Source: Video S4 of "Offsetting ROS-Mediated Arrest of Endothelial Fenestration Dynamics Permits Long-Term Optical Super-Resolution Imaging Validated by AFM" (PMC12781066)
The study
The authors work on live imaging of fenestrations, the 50-350 nm holes through liver sinusoidal endothelial cells. They use atomic force microscopy (AFM), which needs no label, to separate effects of a dye from effects of light.

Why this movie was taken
It tests a membrane dye, CellMask Membrane, without any antioxidant or oxygen scavenger in the medium. The main text also cites Video S4 for another dye, BioTracker 555, so the dye is not fully certain. Primary cells from wild-type male C57BL/6 mice are scanned repeatedly in one area at 37 °C. The general protocol is plain medium, dye, dye washout, then lamp illumination, sometimes repeated; which steps are shown is uncertain. Three panels show the same area: the left two appear to be topography (brighter is higher; how they differ is not stated), the right appears to be stiffness (bright is stiff substrate, dark is soft cell). Fenestrations are dark holes at left and middle, bright spots at right. Clock 0 to 36 min. Scale bar 1 µm.

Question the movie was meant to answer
Do the position, size and number of fenestrations change over the recording, and if so, when and how?

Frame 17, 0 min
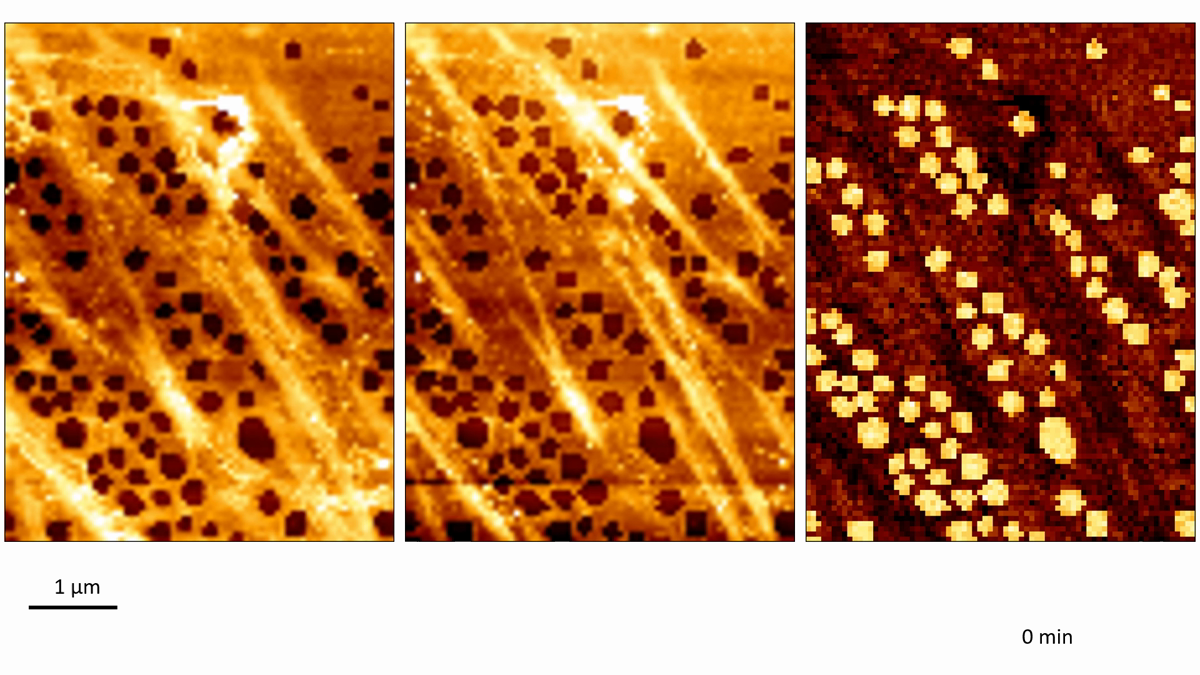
This is the thin, flattened periphery of a liver sinusoidal endothelial cell, the cell that lines the liver's capillaries. Its fenestrations are membrane-lined pores without a diaphragm, often grouped into sieve plates, which in the intact liver let plasma, solutes and small lipoprotein particles reach hepatocytes while holding back blood cells. From other work, actin and spectrin support the pores, and in living cells they can open, close, move and change diameter within minutes. Membrane lipid organisation also matters, so a dye inserted into the bilayer, or oxidants it generates under light, could plausibly disturb them. Label-free AFM can test this without needing the dye for imaging.

At the start the cell is richly fenestrated, with many tens of pores, mostly about 150-300 nm wide. The holes coincide with stiff spots where the tip reaches the substrate, so they are open through the cell rather than shallow pits. Pores cluster in lanes between raised oblique ridges, probably actin bundles; these look relatively soft, perhaps because thicker cytoplasm hides the substrate. One opening of nearly 0.5 µm exceeds the usual range and may be merged fenestrations or a gap. The coarse sampling limits sizing of the smallest pores. No response to treatment can be judged yet.

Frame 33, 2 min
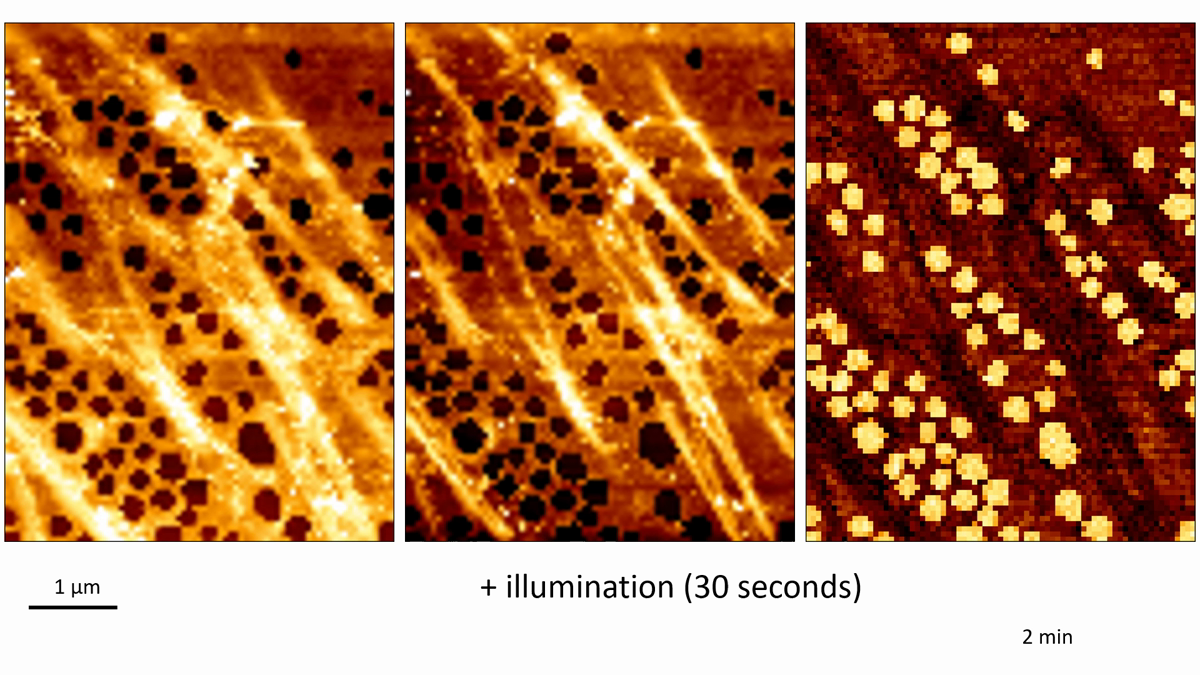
The cell keeps its sieve plates open through this first marked light exposure ("+ illumination (30 seconds)"), while its fenestrations jostle within them. Nearly every one can be matched to one seen two minutes earlier, in the same lanes between the straight ridges and still reaching stiff substrate. The opening of about 0.5 µm also persists, so it is a lasting feature rather than a momentary tear.

Mean pore size and open area are unchanged, but each pore shifts on its own by about 45 nm, beyond any shared drift. In the upper sieve plate neighbouring pores are rearranged, one now looking larger, perhaps by enlargement or fusion. The raised, soft material around an isolated pore beside the main ridge has thinned to a strand, and that pore appears smaller. This could be membrane or loosely attached material moving, or being swept by the tip.

Such remodelling fits normal dynamics: in other AFM work fenestrations migrate within their plates and change diameter (PMC7311612). The movie's title card names CellMask membrane, so this is probably light on dyed membrane, but when the dye was added or washed out is not shown; oxidative damage could also lag.

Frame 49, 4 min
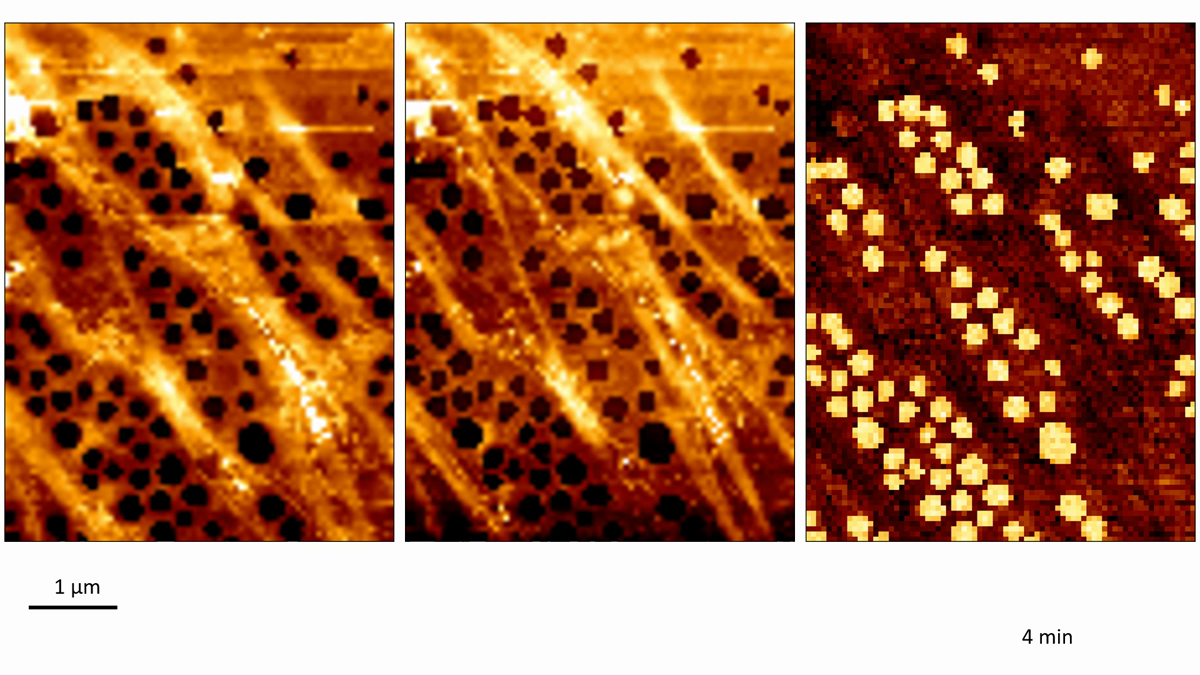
The cell keeps its fenestrations open through the first two minutes or so after the illumination. Almost every pore seen at 2 min is still in its lane and still reaches stiff substrate, with no consistent shrinkage or widening. The opening of about 0.5 µm also persists. The darker surroundings in the height maps probably reflect rescaling or levelling, because the stiffness map shows no matching gain in open area.

In the upper sieve plate, the pore that looked enlarged or fused is again resolved as separate neighbours, so any fusion was brief, or thin membrane between the pores went undetected in that scan. Near the upper left edge, a shallow pit appears within raised material but gives only a weak stiffness signal. It may be a thinned patch or an incompletely open pore, though a scanning artefact is possible.

The main ridge now looks rough and broken along its lower part. Its membrane or underlying fibres may be shifting, but tip contact could do the same. No general response to light is evident yet.

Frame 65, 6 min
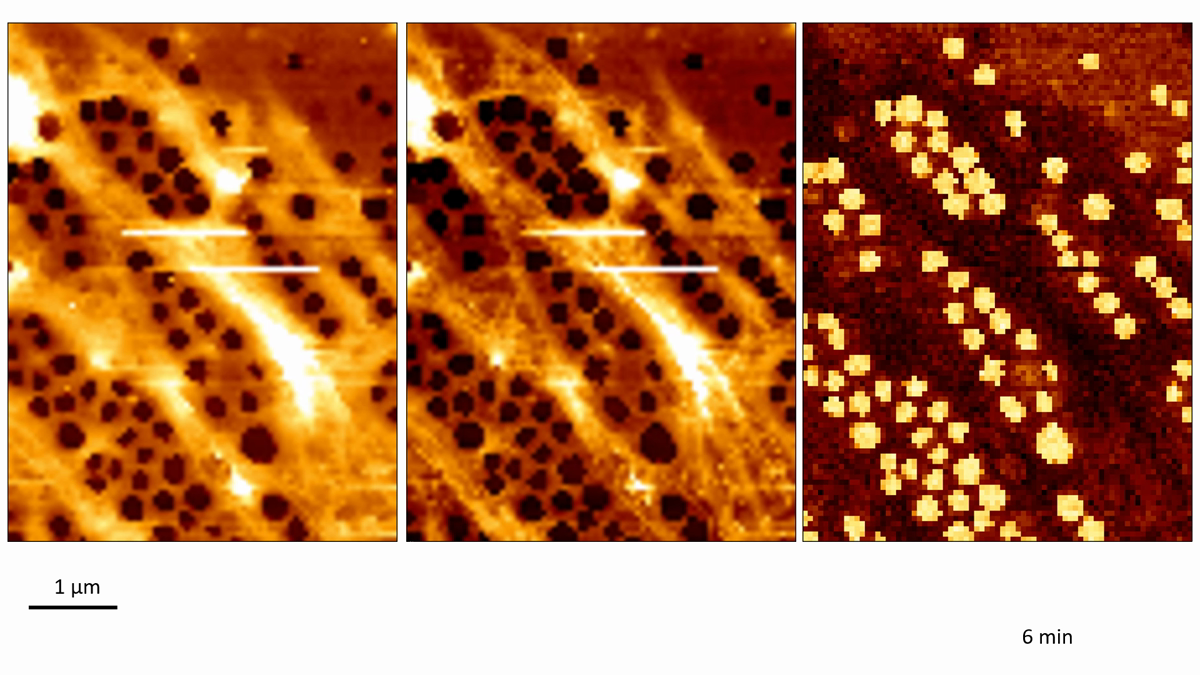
The cell now reorganises its skeleton while its fenestrations stay open, roughly four minutes after the marked exposure. The thin, straight ridges that crossed the field through 4 min, probably actin stress fibres, largely fade. Along the main ridge, the pair of narrow fibres is replaced by one broad, smooth, tapering mass, and raised material gathers at the upper left edge. The stiffness map shows a softer band along the main ridge, consistent with thicker cytoplasm or bundled, collapsed fibres. AFM's ability to show fibres also depends on loading force and scan speed (PMC5554186), so changed tip contact may contribute, although pore rims remain sharp.

The pores also become steadier. Each now shifts relative to its neighbours by only about 20 nm in two minutes, against 35-45 nm in the earlier scans, which nears the sampling limit. Their sizes and open area have not changed. A weaker hold from fibre tension, or a membrane made less mobile by dye and light, could explain this; the timing alone cannot separate them.

In the central lane, a shallow depression faintly present since 0 min now gives a clear intermediate stiffness. It could be thinning cytoplasm or a pore beginning to form, but it is not an open fenestration.

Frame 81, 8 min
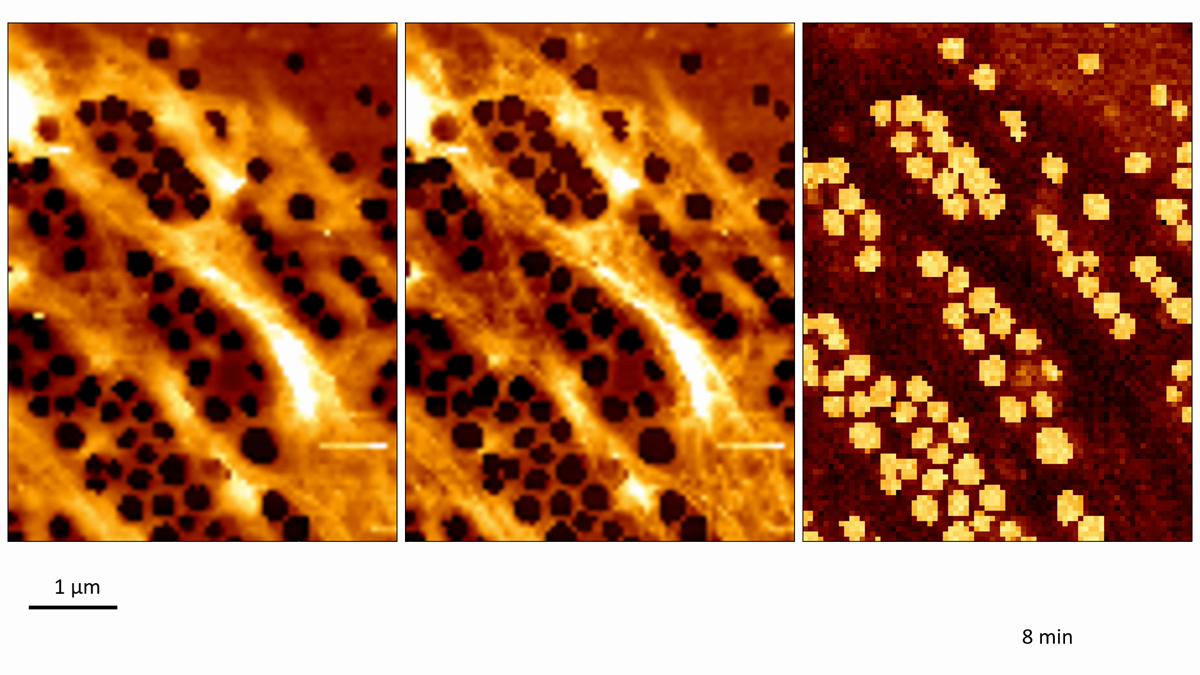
The cell's fenestrations begin to widen about six minutes after the marked exposure, without moving. Most pores grow together: the mean diameter rises by roughly a tenth, from about 260 to 290 nm, and the stiff, open area rises from about 16 to 20% of the field, so this is more than darker contrast in the height maps. The pores remain in their lanes and the opening of about 0.5 µm hardly changes.

The straight fibres have not returned. Broad soft ridges now frame rounded sieve plates, and the main ridge is continuous and narrow, with no sign of collapse. Well-fenestrated cells are thought to have relaxed actin with few stress fibres (PMC9456121), so release of fibre tension, or material drawn from the plates into the ridges, may let the pores dilate; firmer tip contact could also enlarge them.

Cytoplasmic bridges in the lower part of the upper plate have become very thin or undetected, and three small pores in the lower plate nearly join. The central-lane patch persists as a shallow, smooth depression of intermediate stiffness, probably truly thinned cytoplasm, but still not open.

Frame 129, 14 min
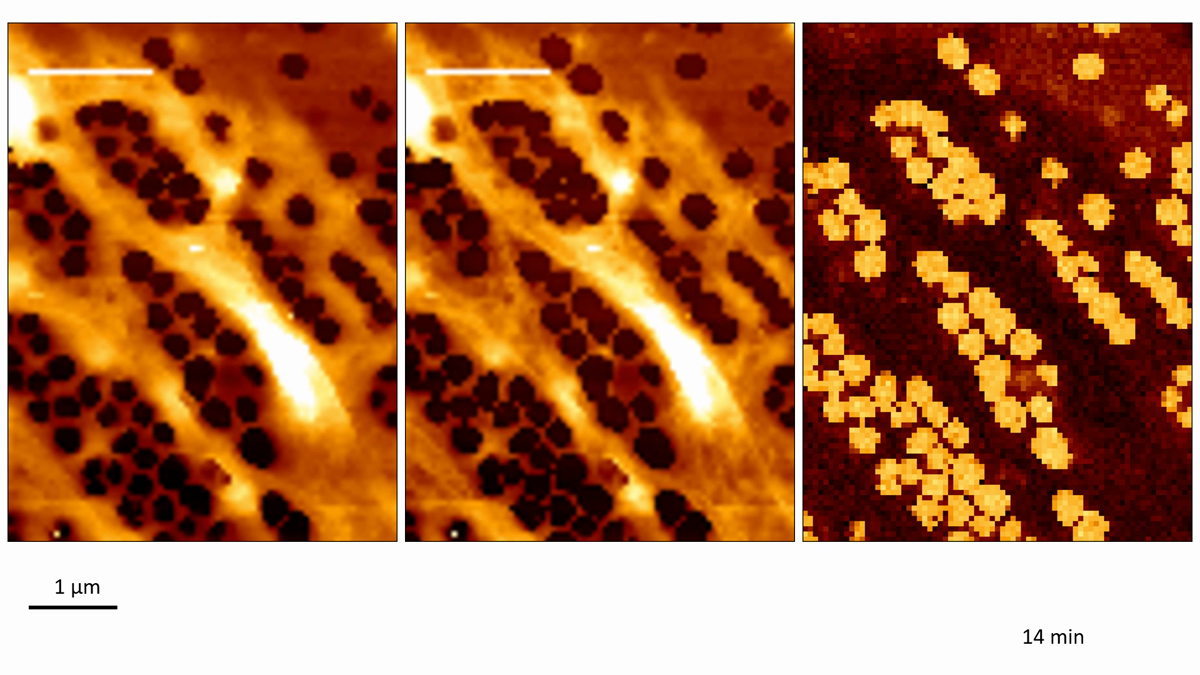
The cell's fenestrations keep widening as the cytoplasm between them thins, while their lanes and neighbours stay fixed. The widening that began at 8 min builds through 10 and 12 min and is clearest at 14 min, when the mean diameter is about 330 nm and open area reaches about a quarter of the field. Stiff spots enlarge and join into near-continuous strips in the upper plate and central lane. Faint bridges and points of material remain between many neighbours, and the number of pores that can be separated is unchanged, so existing pores are dilating and crowding rather than new ones forming.

The main ridge broadens as the pores widen and the last fine fibres fade, so cytoplasm or actin may be drawing into it, though altered tip contact could exaggerate both. Widening is not universal: two isolated pores beside the upper plate give smaller, weaker stiff signals and may be narrowing. The central-lane depression has shrunk between enlarging neighbours without opening, which weakens the idea of a forming fenestration.

A delayed effect of the marked light exposure is possible, but cumulative scanning or spontaneous remodelling could also contribute.

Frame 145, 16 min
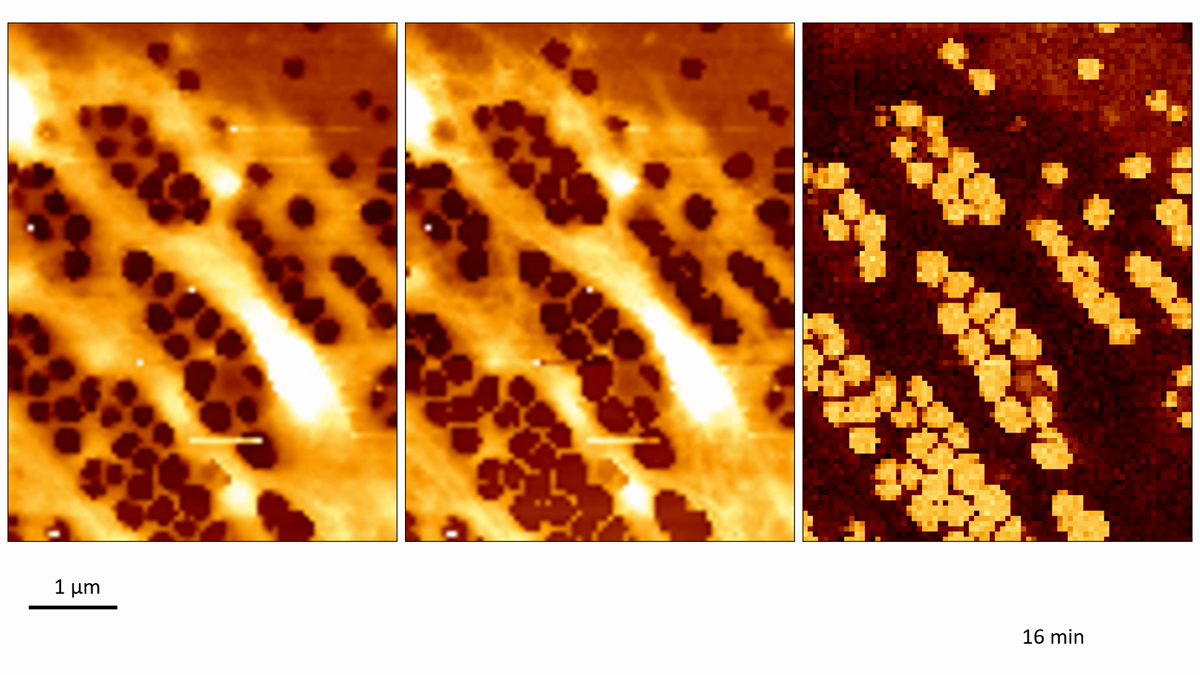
The cell's fenestrations now follow two opposite courses. In the lower plate the bridges thin further: several are no longer resolved, leaving branched traces and small islands of material between neighbours, and the stiff area there has become more continuous. The pair at the lower edge also appears joined, as do pores in the lane beyond the main ridge. Bridges this thin could have parted or simply fallen below what the tip detects. The paler pore floors are probably height levelling, since the tip still meets stiff substrate there.

Near the top, isolated pores instead narrow. One of the two beside the upper plate, flagged at 14 min, has almost lost its stiff signal and is now a small shallow pit, so it is probably closing; the other remains open. The upper end of that plate also shrinks back into smaller, separate pores. Total open area is therefore about the same as at 14 min.

Membrane and actin may be redistributing between isolated pores and crowded plates. Uneven tip contact, visible as scan streaks, could exaggerate this. The central-lane depression still has not opened.

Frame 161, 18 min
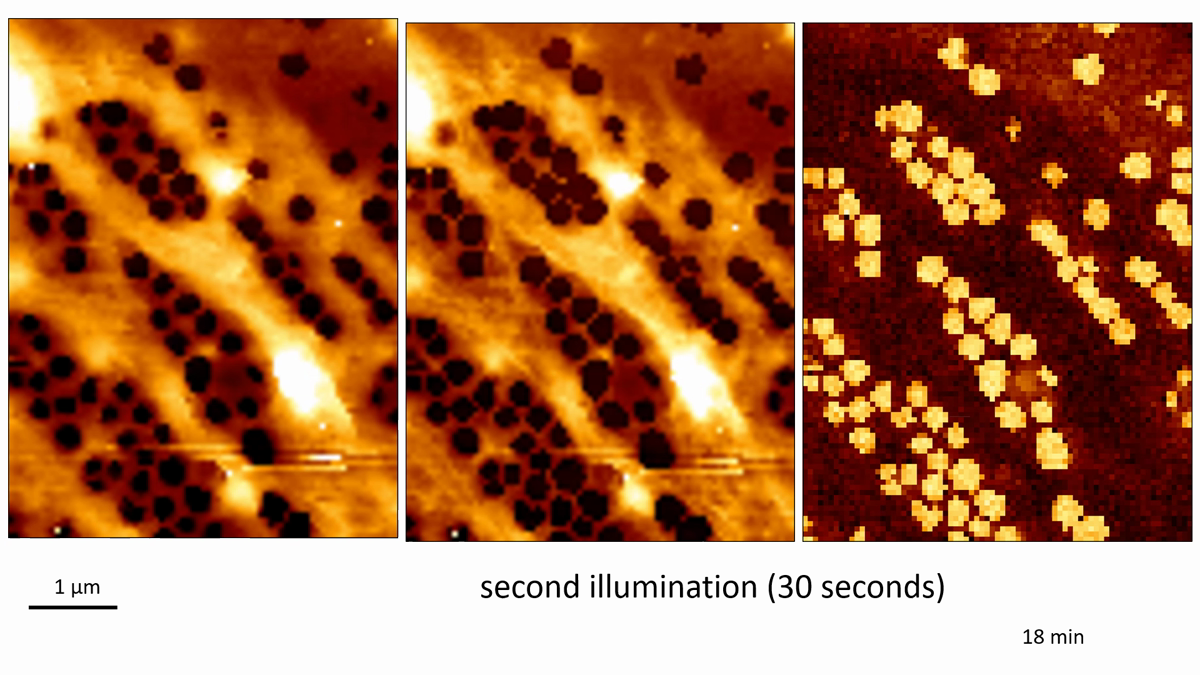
The cell's sieve plates are again divided into separate fenestrations, in the scan marked with the second 30-second illumination. Most pores narrow, the mean diameter falling by nearly a tenth to about 290 nm. In the lower plate, complete cytoplasmic bridges surround pores that looked merged at 16 min, and the stiff strips break back into smaller spots there, in the central lane and beyond the main ridge. Their arrangement is preserved, so the bridges unresolved at 16 min were probably intact but too thin or too easily deflected for the tip to detect. Recovery across most plates within one scan suggests a change in tip contact, or cytoplasm rapidly thickening between the pores; light cannot be credited from timing alone.

The nearly closed pore beside the upper plate is now two small, dark holes with a weak stiff signal, so its closure was incomplete or reversing. Its neighbour remains small and weakly stiff. The central-lane depression is wider again as adjacent pores shrink, but stays unopened. The main ridge's high part has shortened into a more compact, rounded body, as its material gathers or part of it spreads back out.

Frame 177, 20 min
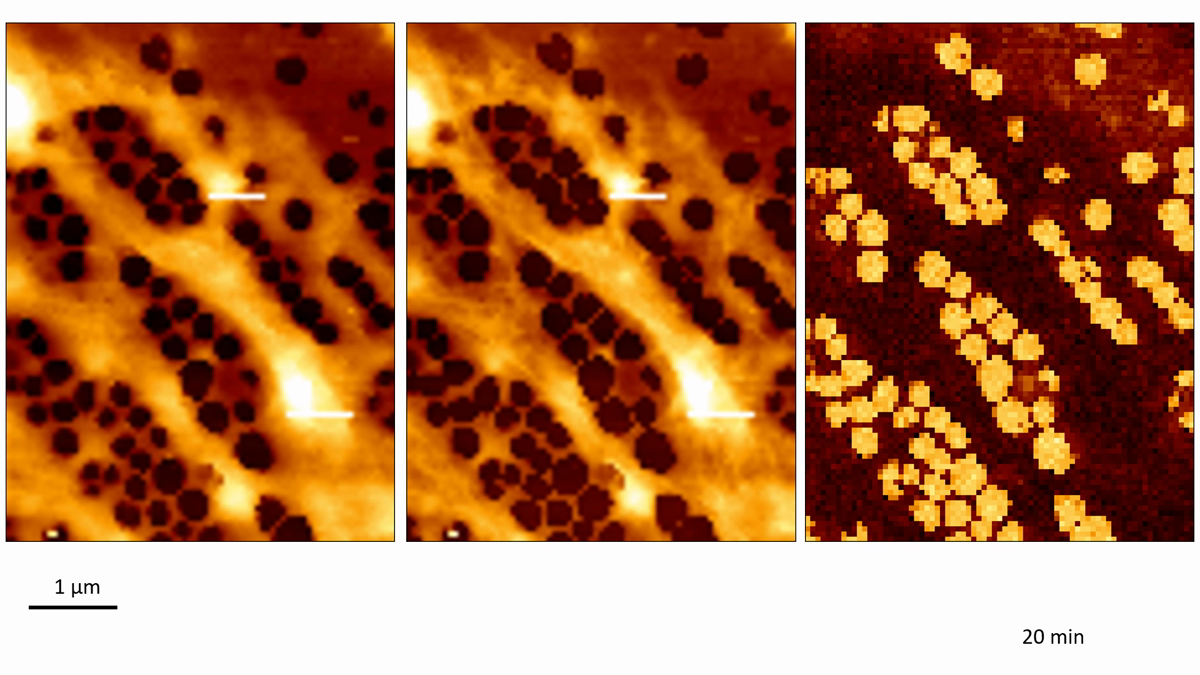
The cell's fenestrations widen again in the first two minutes or so after the second marked exposure. Most of the narrowing seen at 18 min is regained: over half the pores enlarge clearly, almost none shrink, and the open area returns from about 20 to 24% of the field, close to its level at 16 min. Stiff spots in the lower plate, central lane and upper plate touch again. The dip at 18 min was therefore brief, as expected for changed tip contact during that scan or a short-lived tightening, rather than lasting closure.

Nearly every pore can be matched to one at 18 min in the same place, and the cytoplasmic bridges in the lower plate remain visible, which supports the view that the plates had not torn.

Beside the upper plate, the two small holes now appear as one small pore with a somewhat stronger stiff signal, consistent with partial reopening. Its neighbour gives a smaller signal and may still be narrowing. The central-lane depression shrinks between its neighbours and remains unopened, again behaving like thin cytoplasm squeezed by adjacent pores. The highest part of the main ridge shrinks, probably as cytoplasm redistributes.

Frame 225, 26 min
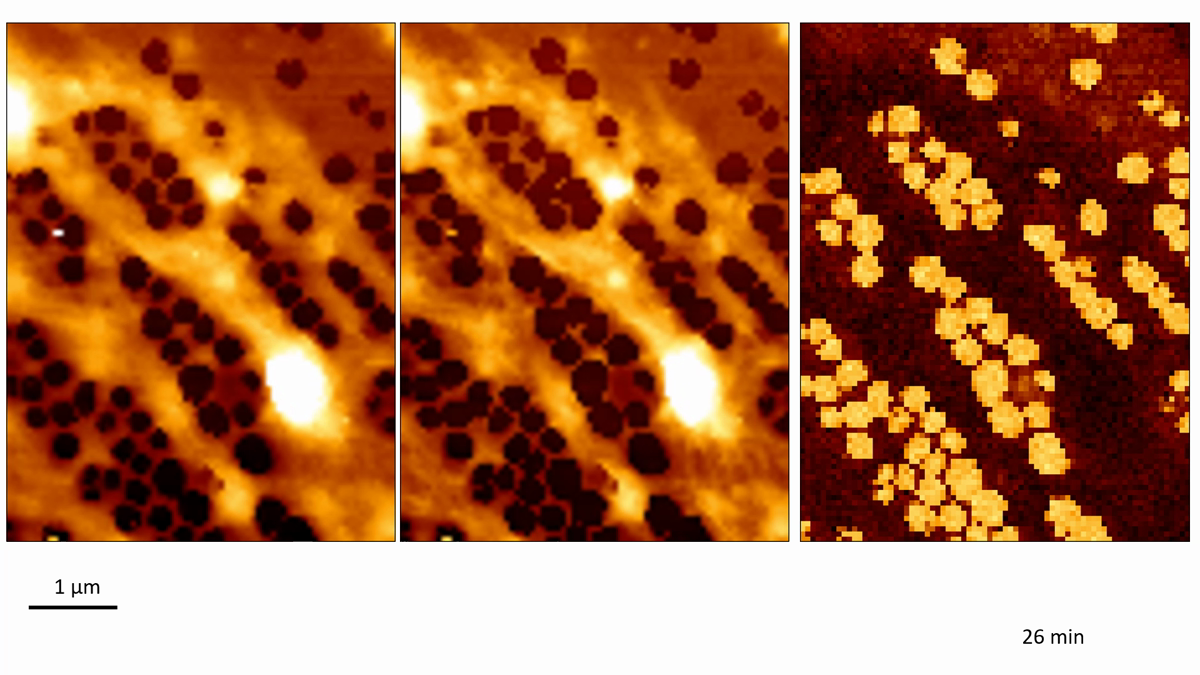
The cell now builds up a compact mound at the lower end of the main ridge, while its wide fenestrations hold their places and sizes. The rounded body present there since 18 min enlarges from 22 min, most clearly by 24 and 26 min, when its highest part is roughly 0.6 by 0.8 µm. It coincides with soft cell, so cytoplasm, a vesicle or organelle, or actin contracting out of the former fibres could be gathering there; height alone cannot separate these, and soft attached material is also possible. The shrinkage noted at 20 min was therefore a fluctuation, not a lasting decline.

Pores beside the mound stay open and are not obviously pushed aside, so the swelling is local. Some bridges in the lower plate are again hard to detect at 26 min, but the stiff area stays near 25% of the field throughout, favouring very thin or deflected bridges over real fusion. The small pores beside the upper plate persist, and the central-lane depression remains unopened. The mound follows the second exposure but grows from a ridge that formed earlier, so this does not establish a light effect.

